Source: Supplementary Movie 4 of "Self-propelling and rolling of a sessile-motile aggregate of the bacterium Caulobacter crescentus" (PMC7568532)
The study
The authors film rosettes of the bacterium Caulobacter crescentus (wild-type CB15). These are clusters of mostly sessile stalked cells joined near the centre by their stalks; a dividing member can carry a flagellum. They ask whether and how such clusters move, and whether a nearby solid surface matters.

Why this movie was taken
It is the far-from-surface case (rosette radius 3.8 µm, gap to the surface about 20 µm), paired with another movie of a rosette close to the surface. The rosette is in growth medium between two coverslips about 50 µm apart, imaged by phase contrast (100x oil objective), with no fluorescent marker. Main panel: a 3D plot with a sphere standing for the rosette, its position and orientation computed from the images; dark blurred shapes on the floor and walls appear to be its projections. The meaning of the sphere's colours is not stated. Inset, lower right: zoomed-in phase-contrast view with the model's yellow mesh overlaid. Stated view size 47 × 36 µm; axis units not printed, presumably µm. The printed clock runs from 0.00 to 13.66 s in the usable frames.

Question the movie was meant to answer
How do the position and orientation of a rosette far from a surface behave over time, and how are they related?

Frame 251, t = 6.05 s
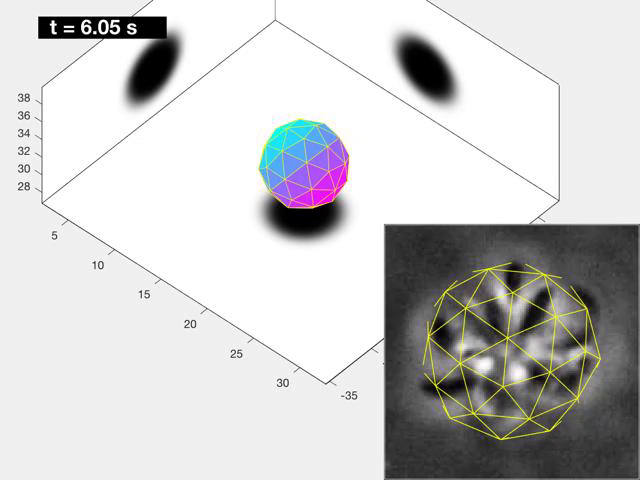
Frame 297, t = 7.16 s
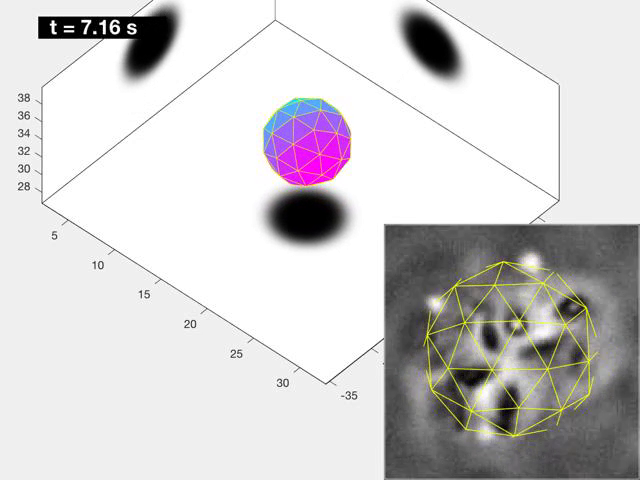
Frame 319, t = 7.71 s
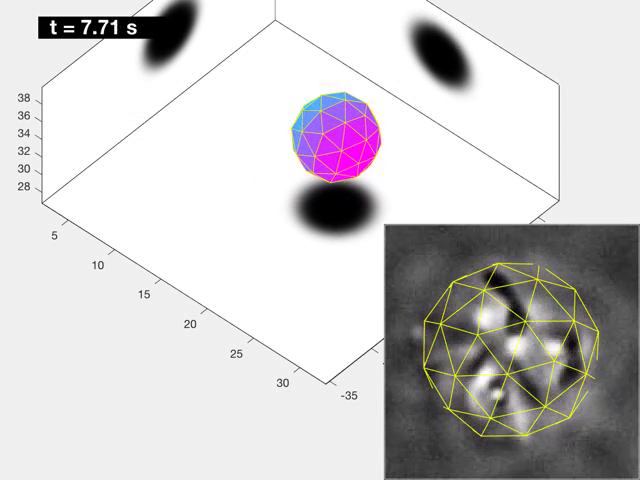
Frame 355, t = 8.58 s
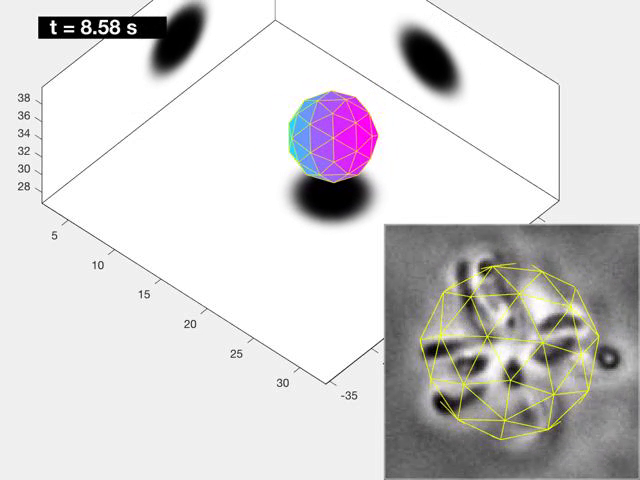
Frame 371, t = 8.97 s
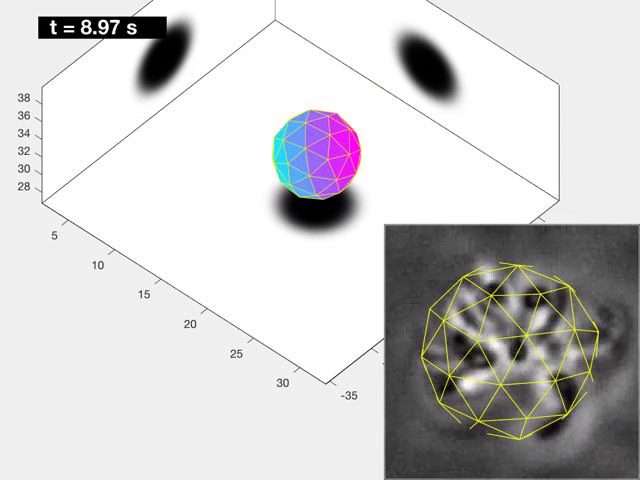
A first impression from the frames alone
Travel direction holds in the rosette's own frame for about 2 s, then flips abruptly. Frames and modelled pose: at 3.1-4.9 s and 7.3-9.1 s the direction of travel is fairly constant relative to the cluster while the cluster turns in space. Near 6.6 s travel almost stops and then resumes about 150 degrees away in that frame. Near 12.4 s it swings from down to nearly up (well over 100 degrees) while the cluster turns only about 55 degrees. Established: inertia is negligible, so a fixed, steady push cannot do this. Inference: one or more flagella on member cells reverse, stop or hand over, so motor switching in a few cells steers a cluster of mostly sessile cells. No flagellum is visible, and the flips rely on inferred depth.

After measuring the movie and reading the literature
Cluster turns sharply while its spin mostly persists
In one free-floating cluster of mostly sessile bacteria, the computed direction of travel turned sharply several times while its spin changed little; one of the two flagged turns is clear in the sideways motion, the other depends mostly on depth guessed from image contrast, and the cause was not seen.

This movie shows one rosette about 20 um from glass, so every statement is about one cluster. The cause is untested: no flagellum is visible, depth has no independent check, and no mutant was filmed.

I recovered the modelled pose in 565 of 565 frames; two readouts of orientation agree to a median of 1.7 degrees. I then expressed travel and spin in the cluster's own frame.

Travel is sometimes locked to the cluster. The best stretch, 3.6-6.3 s, has body-frame order 0.89 against 0.23 in the laboratory. But the named windows are only partly steady, and over the whole movie body-frame persistence is no better than with shifted orientations. The two-second rule is not supported.

The 6.6 s turn is real in the rendered path. Direction at 6.4 and 6.9 s differs by 106-162 degrees while the cluster turns 31, and it survives removing depth. Its sideways misfit to a constant push is the largest of the 16 times tested, 0.227 um against a Brownian 95% bound of 0.109. It is brief: longer averages on each side differ by only 25 degrees. The 12.4 s turn is about 160 degrees but mostly vertical. Its sideways misfit is only slightly above the bound (0.132 against 0.110 um), and the supplement's depth calibration scatters by about 3 um, as large as the excursion.

A constant push also fails sideways in 32 of 50 windows. Failure is therefore common, and not a signature of a motor event.

Spin adds information. Reversing one motor should reverse thrust and spin together (inference). That fits 1.0-1.3 s, where spin direction changes by 170 degrees. At 6.6 s it changes by 34 degrees, though spin slows. With matched smoothing, spin changes by more than 90 degrees in 1 of 8 or 0 of 5 turns here, but in 7 of 12 turns of the near-surface cluster. The near-surface result agrees with the paper's account of motor reversal during rolling (Fig. 4).

A partial change of drive, such as one of several flagella switching, is my best single mechanism at about 35%. Reconstruction error is at least as likely overall (about 40%), and leads at 12.4 s.

The paper already shows sharp turns and about 1 s switching, and suggests that several flagella would cause fluctuations it did not notice. Choanoflagellate colonies (PMC7616083, opened) show uncorrelated flagella driving a shared body. What remains new is a far-versus-near contrast in one cluster each: a modest lead.

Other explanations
1. Depth and pose-reconstruction error (about 40% overall; leading for 12.4 s). For: SI Fig. 6d shows a scatter band of about 3 um around focus, with outliers; the 12.4 s excursion is 2-3.5 um. Modelled z follows orientation more than shifted data (R2 0.62 vs 95th percentile 0.53); x and y do not, though real body-locked thrust could also do this. Misfit to a constant push is much larger with z (0.683 vs 0.132 um at 12.45 s). In-plane spin sign and size are model-based too. Against: the 6.6 s turn persists without z; image features, fitted to the same z (blocked r 0.54), still show a smaller fall and a rise about 12.2-13 s; x-y misfit at 12.45 s is weakly above the null.

2. Reversal of one motor, the paper's near-surface mechanism (about 20%). For: fits 1.0-1.3 s; at about 12.0 s spin almost stops (0.33 rad/s) and points elsewhere before returning, and spin averages before and after 12.4 s differ by 68 deg, so 11.4-12.5 s could be a short reversed episode. Against: no lasting spin reversal at 6.6 or 12.4 s.

3. Brownian motion or flow (about 5%). Thermal motion fails the test at 6.6 s. Background flow is untested.

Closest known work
PMC7568532 (source, opened): same movie; sharp reversals from motor switching; multi-flagellum fluctuation proposed but not noticed.
PMC7616083 (opened): choanoflagellate colonies as aggregate random walkers; each flagellum stochastic and uncorrelated, thrust and torque are sums, giving stochastic helical swimming. Same: body-fixed net thrust and spin that vary with individual flagella. Differs: eukaryote, many flagella, no motor reversal, no analysis of single turns with spin kept.
PMC6356978 (abstract only): simulated swimmer with two steady flagella; thrust and body spin need not scale together.
Left as new: only the contrast, in one cluster each, between turns with little spin change far from the surface and turns with spin change near it.

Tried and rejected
Regular icosphere template, with the inset taken as the upper hemisphere: lost tracking. The inset shows the z<0 side and the mesh is mirror-symmetric; results use the refit in a check. Wall-shadow positions dropped for poor fits. Image-feature depth (r 0.54) too weak, and not independent. My earlier count of 12 of 13 turns with spin change below 70 deg is not used as evidence: some peaks flank one event and many depend on z; matched counts in a check replace it. A constant-push failure as an event detector was rejected, since 32 of 50 windows fail.

